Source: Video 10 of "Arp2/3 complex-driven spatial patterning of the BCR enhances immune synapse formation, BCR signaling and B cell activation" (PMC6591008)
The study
The authors image mouse B cells meeting antigen on the surface of living antigen-presenting cells, and test what the Arp2/3 complex, which nucleates branched actin, does there, using siRNA or the inhibitor CK-666.

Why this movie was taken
It is the control, to be compared with a CK-666 movie. An A20 D1.3 mouse B-lymphoma cell, whose receptor recognises hen egg lysozyme, was pre-treated for 1 h with 100 µM CK-689, the inactive analogue of CK-666, then added to COS-7 cells presenting the antigen. Green: F-Tractin-GFP, a filamentous actin reporter in the B cell. Red: mHEL-HaloTag, transmembrane hen egg lysozyme on the COS-7 cell, labelled with a fluorescent Halo dye. Single two-colour panel of the contact site, by instant structured illumination microscopy (ISIM), deconvolved. One image every 6.6 s; the printed clock (min:s) runs from 00:00 to 06:36. No scale bar in the frames.

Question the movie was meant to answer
How do B cell actin and the antigen on the presenting cell behave over time at the contact site in a control cell?

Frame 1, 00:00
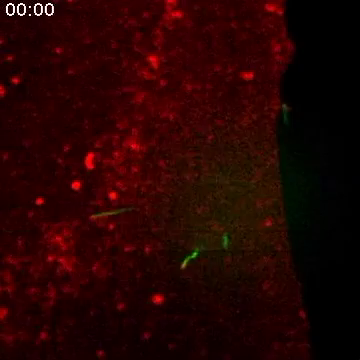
The B cell is at the very start of its encounter with antigen, touching the presenting cell with a few thin actin-rich protrusions while most of its body still sits above the imaged plane. F-Tractin marks three or four slender processes on or beside the COS-7 surface, one of them at that cell's free edge, around a diffuse haze that is probably the out-of-focus B cell body.

The COS-7 membrane carries mHEL, which can move laterally, and the D1.3 receptor on the B cell binds it. In B cells generally, bound receptors gather with antigen into signalling microclusters, and actin first drives probing and spreading, then helps carry the clusters inward into a central cluster, the cSMAC of an immune synapse. Arp2/3 builds the branched actin thought to power much of this. CK-689 should leave Arp2/3 active, so this cell sets the normal behaviour against which CK-666 is judged.

No synapse exists yet: there is no continuous actin ring, and antigen beneath the haze is dim and fairly even. The bright mHEL spots elsewhere lie mostly away from the protrusions, so they are probably COS-7 vesicles or membrane folds rather than receptor-gathered clusters. Some protrusions overlap mHEL signal near their tips, which fits contact but does not prove receptor binding.

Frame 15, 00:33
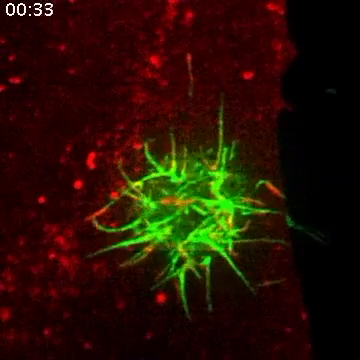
The B cell has settled onto the COS-7 cell and is probing it with a burst of actin-rich protrusions. F-Tractin shows a loose mesh of curved ridges by 00:06, too sudden to be assembly alone; the cell body probably also dropped into the imaged plane. From 00:13 to 00:33 the mesh thickens and long spikes radiate from its margin in nearly every direction. Such spikes usually hold bundled filaments, and the mesh at their bases is probably where Arp2/3 branching contributes, though F-Tractin cannot distinguish the two.

The cell is also beginning to collect antigen. mHEL now brightens as streaks along several protrusions, strengthening the case that they engage antigen, although folded COS-7 membrane could add signal. One streak inside the contact starts on an actin ridge and becomes mHEL-dominated by 00:33, so antigen probably accumulates there as local actin thins. Antigen remains scattered, with no central cluster. Most bright COS-7 spots outside the contact barely move, consistent with their being unrelated to receptor gathering.

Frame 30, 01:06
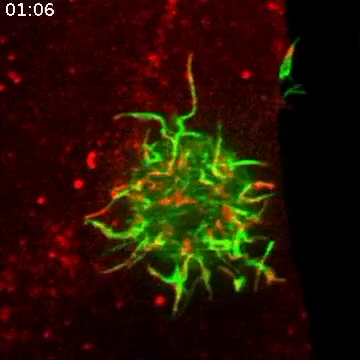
The B cell is shifting from probing to gathering antigen: its central actin mesh is being dismantled while mHEL collects in many discrete patches. From about 00:39 the thick F-Tractin ridges thin into short fragments. A dense actin patch on the side facing the COS-7 edge peaks around 00:46 to 00:52, then breaks up, leaving mHEL clusters nearby. These are probably receptor-antigen microclusters, though folded membrane could contribute. The older central streak persists, and the patches have not merged into a cSMAC.

Protrusions remain dynamic: many long, straight spikes shorten, bend or vanish, while shorter curved ones replace them. One mHEL-tipped protrusion near the free edge moves slightly inward, perhaps through retraction or actin flow; another opposite it keeps its tip almost fixed, as if anchored. The isolated mHEL strand beyond the contact gains F-Tractin and visibly joins the cell by 00:59, so it is probably a B cell protrusion engaging antigen. Arp2/3 may sustain this remodelling, but only the CK-666 comparison can test that.

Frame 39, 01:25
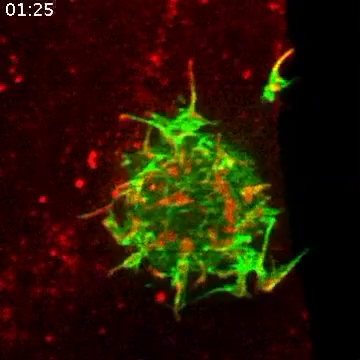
The B cell is merging antigen into larger clusters while its actin shifts from isolated spikes toward thicker webs at the margin. On the side facing the COS-7 free edge, separate mHEL patches join by 01:19 into an elongated band just inside the actin-rich rim. The central streak becomes more compact but stays in place, and the smaller patches opposite the band persist. Receptor-antigen microclusters are probably coalescing locally, perhaps pushed together by actin flow, but no single cSMAC exists yet.

At the rim, F-Tractin fills the space between the bases of two long protrusions, and a second dense web forms near the free edge by 01:25. Such sheet-like growth fits Arp2/3 branching, though F-Tractin cannot identify it. One of those two long protrusions loses its basal kink and straightens while its outer part becomes mHEL-dominated, suggesting tension on an antigen-anchored process as its actin thins. Elsewhere a curved protrusion pulls back, leaving its neighbouring mHEL strand extended.

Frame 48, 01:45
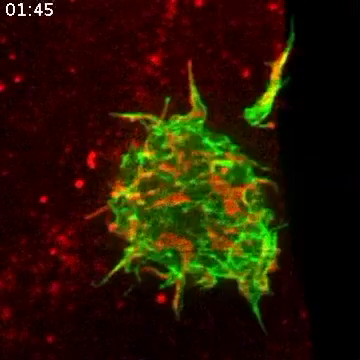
The B cell keeps fusing antigen clusters into fewer, larger ones while it remodels its margin. A patch at the base of a protrusion facing the free edge extends inward from 01:32 and meets the elongated mHEL band by 01:39, making a broad, branched cluster by 01:45. Opposite it, two smaller patches join into an arc. Because the central streak barely moves, this is still local coalescence rather than transport into one cSMAC; short actin ridges beside the clusters could push or drag them together.

The web near the free edge grows into a meshwork as neighbouring spikes swing inward and merge with it, then a new spike extends from its corner. The web between the two long protrusions instead thins into separate ridges. One of those protrusions regains F-Tractin at its base, so its earlier actin thinning was not final disassembly.

Farther along the free edge, a separate actin-rich structure sprouts several spikes by 01:32, then lengthens into one mHEL-rich process. It is probably a B cell protrusion whose link lies out of plane.

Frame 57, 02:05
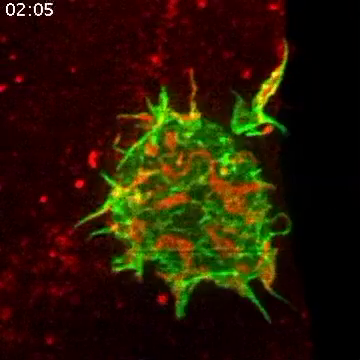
The B cell is consolidating antigen into smoother, more continuous clusters while its actin thins over the contact interior and reorganises at the margin. The broad mHEL cluster facing the free edge fills in and stays joined to a narrow strand that now meets a curved arc of antigen deeper in the contact. The tapered central streak shortens into a rod without moving inward, so local coalescence still dominates and no cSMAC has formed. A dense F-Tractin focus beside the broad cluster compacts by 01:58, then breaks up, perhaps a brief burst of branched assembly.

At the margin, the meshwork near the free edge disperses, exposing mHEL patches, so that web was transient. Long F-Tractin cables form along two other stretches of rim by 01:58, linking protrusion bases; they may be bundled or contractile. The meshwork's corner spike lengthens, bends and curls into a loop by 02:05, perhaps buckling against a held tip. The separate structure fans into a spiked sheet as its long process shortens.

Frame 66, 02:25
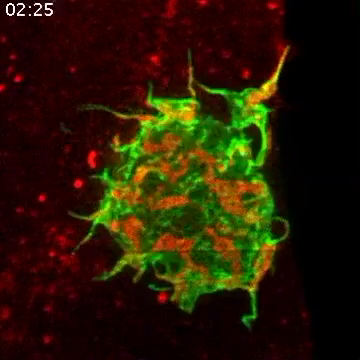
The B cell is widening its actin-rich margin by bridging neighbouring protrusions while antigen clusters keep merging inside the contact. The separate F-Tractin structure near the COS-7 free edge sends an arm back along that edge; the arm lengthens by 02:18 and meets the main rim by 02:25, enclosing a gap. This strengthens the earlier inference that the structure belongs to this B cell. A second arm reaches toward the base of a thin mHEL-rich protrusion. Nearby, an F-Tractin strand spans two protrusions at 02:18, and by 02:25 the space behind it is a web overlying mHEL. This spike-first, sheet-later filling fits Arp2/3 branching between bundled supports, though membrane folding could contribute.

Inside, two mHEL patches beneath that web join, and the broad cluster fills out toward the rim. The central rod stays put, so there is still no cSMAC. On the opposite margin, the cable between protrusion bases loosens and a long spike bends into a hooked tip, while the earlier loop persists.

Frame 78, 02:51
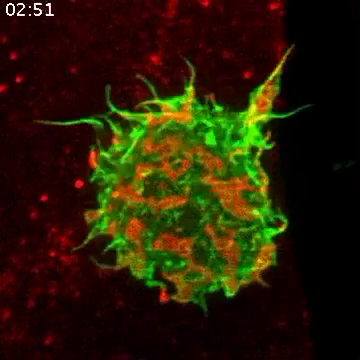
The B cell is drawing its separate actin structure into the main contact and filling the enclosed gap with a dense network. The arm along the COS-7 free edge thickens and joins the rim by 02:38. By 02:45 to 02:51 short F-Tractin ridges crowd the former gap, consistent with branched assembly, although membrane settling into the plane could contribute. The structure's outer process becomes a cone with an mHEL-rich core flanked by actin. Its second arm withdraws instead of forming a lasting bridge.

Antigen keeps consolidating locally: a curved mHEL patch closes into a ring around F-Tractin, a neighbouring patch meets the still nearly fixed central rod, and the broad cluster narrows away from the rim. Actin pushing or flow could drive this, but no cSMAC has formed.

Probing continues at the margin. The hooked spike disappears by 02:38 and the loop tightens, while new spikes extend, one past the COS-7 edge where there is no antigen, so elongation there probably needs no local antigen contact.

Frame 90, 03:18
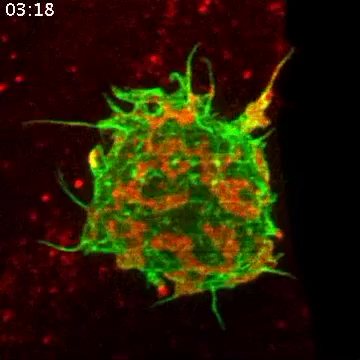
The B cell has now reached its full spread and rebuilds its margin in place, while antigen stays in separate interior clusters. The contact, which about doubled in area after 00:33, stops growing in this interval. By 03:11 bright margin actin, which had mostly moved outward during spreading, moves inward on average, as retrograde flow or spike retraction would produce.

Toward the end, neighbouring spikes at the rim between the cone and a long side spike fuse into a web with small enclosed gaps, and on the side away from the free edge F-Tractin forms a continuous rim between protrusion bases. This repeats the spike-first, sheet-later pattern, consistent with Arp2/3 branching. An isolated mHEL streak beside that rim gains F-Tractin by 03:11, so the B cell has probably engaged it.

Near the free edge, a dense actin patch at the cone's base peaks around 03:04 and then thins, exposing small mHEL patches. The cone's tip barely moves, as if anchored. The spike past the COS-7 edge withdraws and the loop opens and disappears, so growth without antigen may be poorly stabilised.

Inside, the broad cluster closes around an actin pocket, but a compact patch spreads and the rod stays put. Consolidation is therefore reversible, and no cSMAC has formed.

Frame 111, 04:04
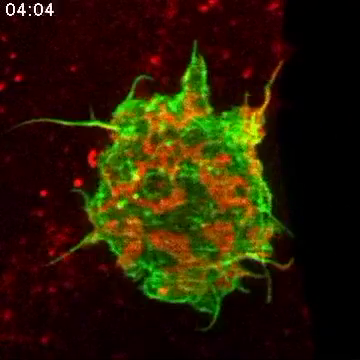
The B cell is shifting its margin, spreading over the COS-7 surface at one side while pulling back at another, with little net change in contact size. On the side opposite the cone, short actin-rich protrusions fill in after 03:37, and by 04:04 a new rim encloses an mHEL spot that had lain at the contact edge. The spot barely moves, so the B cell grew over it. Elsewhere, the rim withdraws from the isolated mHEL streak, which loses F-Tractin after 03:51; the engagement inferred earlier was at best temporary.

Two neighbouring spikes gain a web at their bases by 03:51 and become the sides of one pointed sheet, again consistent with Arp2/3 branching between bundled supports. A spike from the cone's base extends past the COS-7 edge, then retracts. The cone's tip also pulls back, so any anchorage yields.

Inside, F-Tractin forms a clearer ring around a round mHEL-poor pocket beside the central rod, and by 03:57 bright actin puncta dot the pocket and nearby cluster borders, several overlapping mHEL. The mHEL ring that closed by 02:51 breaks into fragments. The rod stays put, but the broad cluster on the free-edge side edges inward by a few per cent of the contact radius. Margin actin moves inward too, so retrograde flow may be carrying antigen, though the movie shows only that both move. There is still no cSMAC.

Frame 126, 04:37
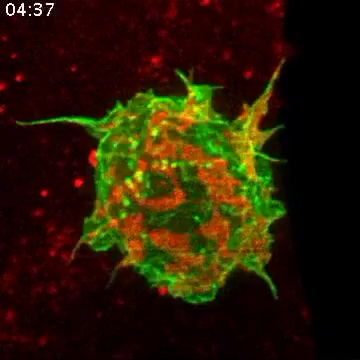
The B cell now assembles actin foci inside the contact while antigen merges and the outer clusters creep inward. F-Tractin puncta scattered around the round mHEL-poor pocket become an arc by 04:17, then a row of distinct spots along the cluster borders that persists to 04:37, with several overlapping mHEL. Such foci probably contain Arp2/3-branched actin; on antigen-bearing membrane sheets, B cell foci are made by Arp2/3 and linked to antigen extraction (PMC6917489), but internalisation is not visible here.

Patches between the foci and rim join into a broad band, so one connected network now holds roughly four-fifths of the bright antigen area. The broad cluster and the patches nearer the rim move toward the centre, while the crescent beside the pocket stays and becomes smoother. Margin actin moves inward at a similar or faster pace, which fits retrograde flow dragging receptor-antigen clusters but does not prove it. No cSMAC forms.

At the margin, the pointed sheet narrows, shoots out a long spike by 04:17, then collapses into a short fan with new spikes. The curled spike beside it is absorbed into the rim. The cone refills into a wide mHEL-rich sheet. Opposite it, the rim retreats from the mHEL spot it had overgrown, while another stretch of rim straightens and reaches the isolated streak again, so margin engagement is reversible both ways.

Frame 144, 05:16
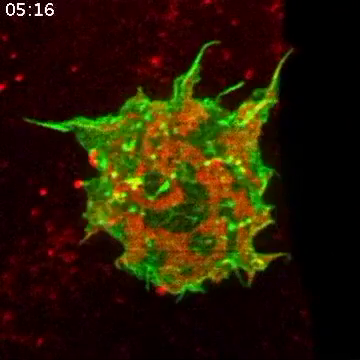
The B cell is linking its antigen clusters into a more continuous, perforated band around the mHEL-poor interior, with actin foci still forming at cluster borders. Patches across the interior from the cone join, enclosing a small F-Tractin-containing hole, and mHEL extends inward from the cone's base. The broad cluster and the patch beneath the fan keep creeping toward the centre, while the central crescent barely moves, so slow inward movement of outer antigen now adds to local merging.

Foci beside the round pocket gather into a dense, mHEL-overlapping patch by 05:03 while part of the earlier row disperses; others appear along the broad cluster. A bright F-Tractin bar then grows along the crescent's inner edge, probably a burst of local assembly. It does not visibly push the crescent, and no cSMAC forms.

At the margin, the short fan sends out another long spike by 04:57, and its mHEL-containing base later narrows. A web fills beside the long spike opposite the cone, and the nearby rim reaches a second isolated mHEL spot by 05:16. Elsewhere, a spike broadens into a rounded sheet by 04:57, then draws out to a point as the rim beside it retracts. Spike-to-sheet conversion is therefore reversible.

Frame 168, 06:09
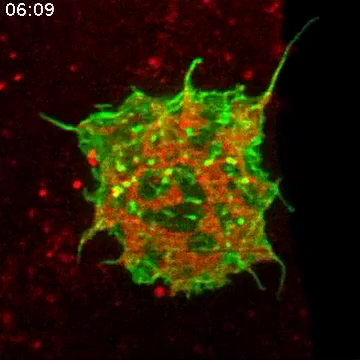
The B cell keeps its antigen in a broad, perforated band while it turns over the actin foci at the band's borders. The F-Tractin bar beside the crescent shortens by 05:30 and is reduced to puncta by 05:43, while the dense patch on the other side of the round pocket resolves into a row of foci. The foci along the broad cluster are longer-lived, and new short bars appear in the larger mHEL-poor area on the crescent's outer side. The crescent still stays put, whereas antigen at the cone's base and in the broad cluster keeps edging inward. Inward movement is therefore slow and uneven, reaching the outer antigen but not the centre, and there is still no cSMAC.

At the margin, a curved spike arches out by 05:43, folds back and merges with the rim by 06:09. Nearby, a dense web incorporates a short spike between two longer ones. Folding as well as Arp2/3 branching could therefore build these webs. One neighbouring sheet narrows to a thin spike that lengthens, then shortens, while another spike, drawn from the narrowing cone, extends far past the COS-7 edge. Elsewhere, the rim withdraws between curved processes, perhaps leaving them held at their tips.

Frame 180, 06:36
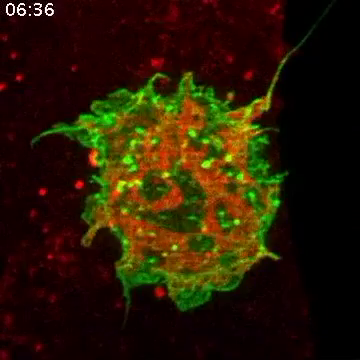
The B cell ends the movie still rebuilding its margin around a broad antigen band that has not become a cSMAC. On the side away from the central spike, F-Tractin-rich sheets spread outward by 06:29 and flank an mHEL spot at the contact edge. Near the free edge, two curved spikes cross by 06:16, and by 06:22 the rim has filled in behind them along their curve. One free end survives as a thin spike until 06:29. This supports spike folding as one route to sheet growth beside probable Arp2/3 branching. The central spike also curls into a knob, then becomes a short point.

The spike past the COS-7 edge keeps lengthening, while the rim beside its base withdraws after 06:22, leaving a narrow mHEL-rich arm that may be held by antigen at its base.

Inside, bars in the larger mHEL-poor area fade to faint puncta, whereas foci at cluster borders largely persist and a small group gathers nearer the free edge. The crescent still stays put. This control cell therefore merged scattered antigen and drew its outer clusters slowly inward while actin kept turning over. The broad cluster ended about a fifth of the contact radius closer to the centre than at 02:38. Arp2/3's share needs the CK-666 comparison.

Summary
The B cell uses continually remodelled actin to explore the COS-7 surface, while its receptors probably hold and cluster mobile mHEL. At 00:00 it touches the presenting cell through a few F-Tractin-rich protrusions. By 00:33 a mesh with radiating spikes covers the contact, partly because the cell body settled into the imaged plane. From 00:39 the interior mesh breaks up as mHEL gathers in patches, which are still separate at 01:25. These merge locally into larger clusters by 02:51, while the margin bridges spikes into sheets and draws in a separate actin structure. The contact doubles in area from 00:33 to about 02:55, then stops growing. After that, margin actin moves inward on average and the outer antigen clusters creep toward the centre; the broad cluster covers about a fifth of the contact radius by the end. The central streak, which became a rod and then a crescent, hardly moves. Actin foci become clear from about 03:55, form a row along cluster borders by 04:37 and are most numerous after about 05:10. By 06:36 mHEL forms a broad, perforated band studded with foci, inside a margin that still advances and retreats. Arp2/3 branching probably supports the webs and foci, but F-Tractin cannot identify it. No cSMAC formed.

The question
The movie answers this largely for one cell. Actin stays dynamic throughout: interior mesh at 00:33, spikes and webs at 01:25 and 02:51, then interior foci, inward movement and a changing rim to 06:36. Antigen goes from scattered at 00:00 to many patches at 01:25. One connected cluster then holds about half of the bright antigen area at 03:18, four-fifths at 04:37 and nearly all at 06:36. mHEL-rich area levels off at nearly half the contact after about 04:37. Consolidation is local at first and sometimes reversible (around 03:18); slow inward movement of outer clusters joins it later. The final band is still spread across the contact, so it is not a cSMAC in the sense of nearly all antigen in one or two central clusters (PMC8318000). In the paper's other movies, one untreated cell and two of the CK-689 cells formed compact clusters only between about 8 and 14 minutes, so this movie probably ends too early. The companion CK-666 cell keeps many spikes and about 20 separate antigen patches at 06:36, which agrees with a role for Arp2/3, but that is one cell against one. The movie does not show that actin moves the antigen or that antigen is internalised.

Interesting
1. Late actin foci sit beside or over mHEL, prominently at 04:37 and 06:36. They could be sites that hold or extract antigen, as reported for Arp2/3-made foci on antigen-bearing membrane sheets (PMC6917489). I am confident of their presence, but not of their function here. Imaging Arp2/3 and clathrin with a sensor for internalised antigen, then adding CK-666 after foci form, would test this.

2. Outer antigen moves inward after spreading stops, while the central crescent stays. Retrograde actin flow could drag only the clusters near the margin, or the centre could be held by firmer adhesion. The uneven movement is clear; its cause is not. Photobleaching stripes in the actin and mHEL together, with CK-666 or a myosin inhibitor added at about 03:00, would show whether they move as one. The mHEL-poor pockets that persist beside the crescent also need membrane labels, to see whether the cells touch there.

3. Curved spikes fold back and merge with the rim at 05:43 to 06:09, and two cross at 06:16 before the rim fills in behind them. Margin sheets may therefore grow by folding as well as branching. I am moderately sure, since out-of-plane motion could mimic fusion. Fast volumetric imaging with membrane, fascin and Arp2/3 labels, with and without CK-666, would test it.

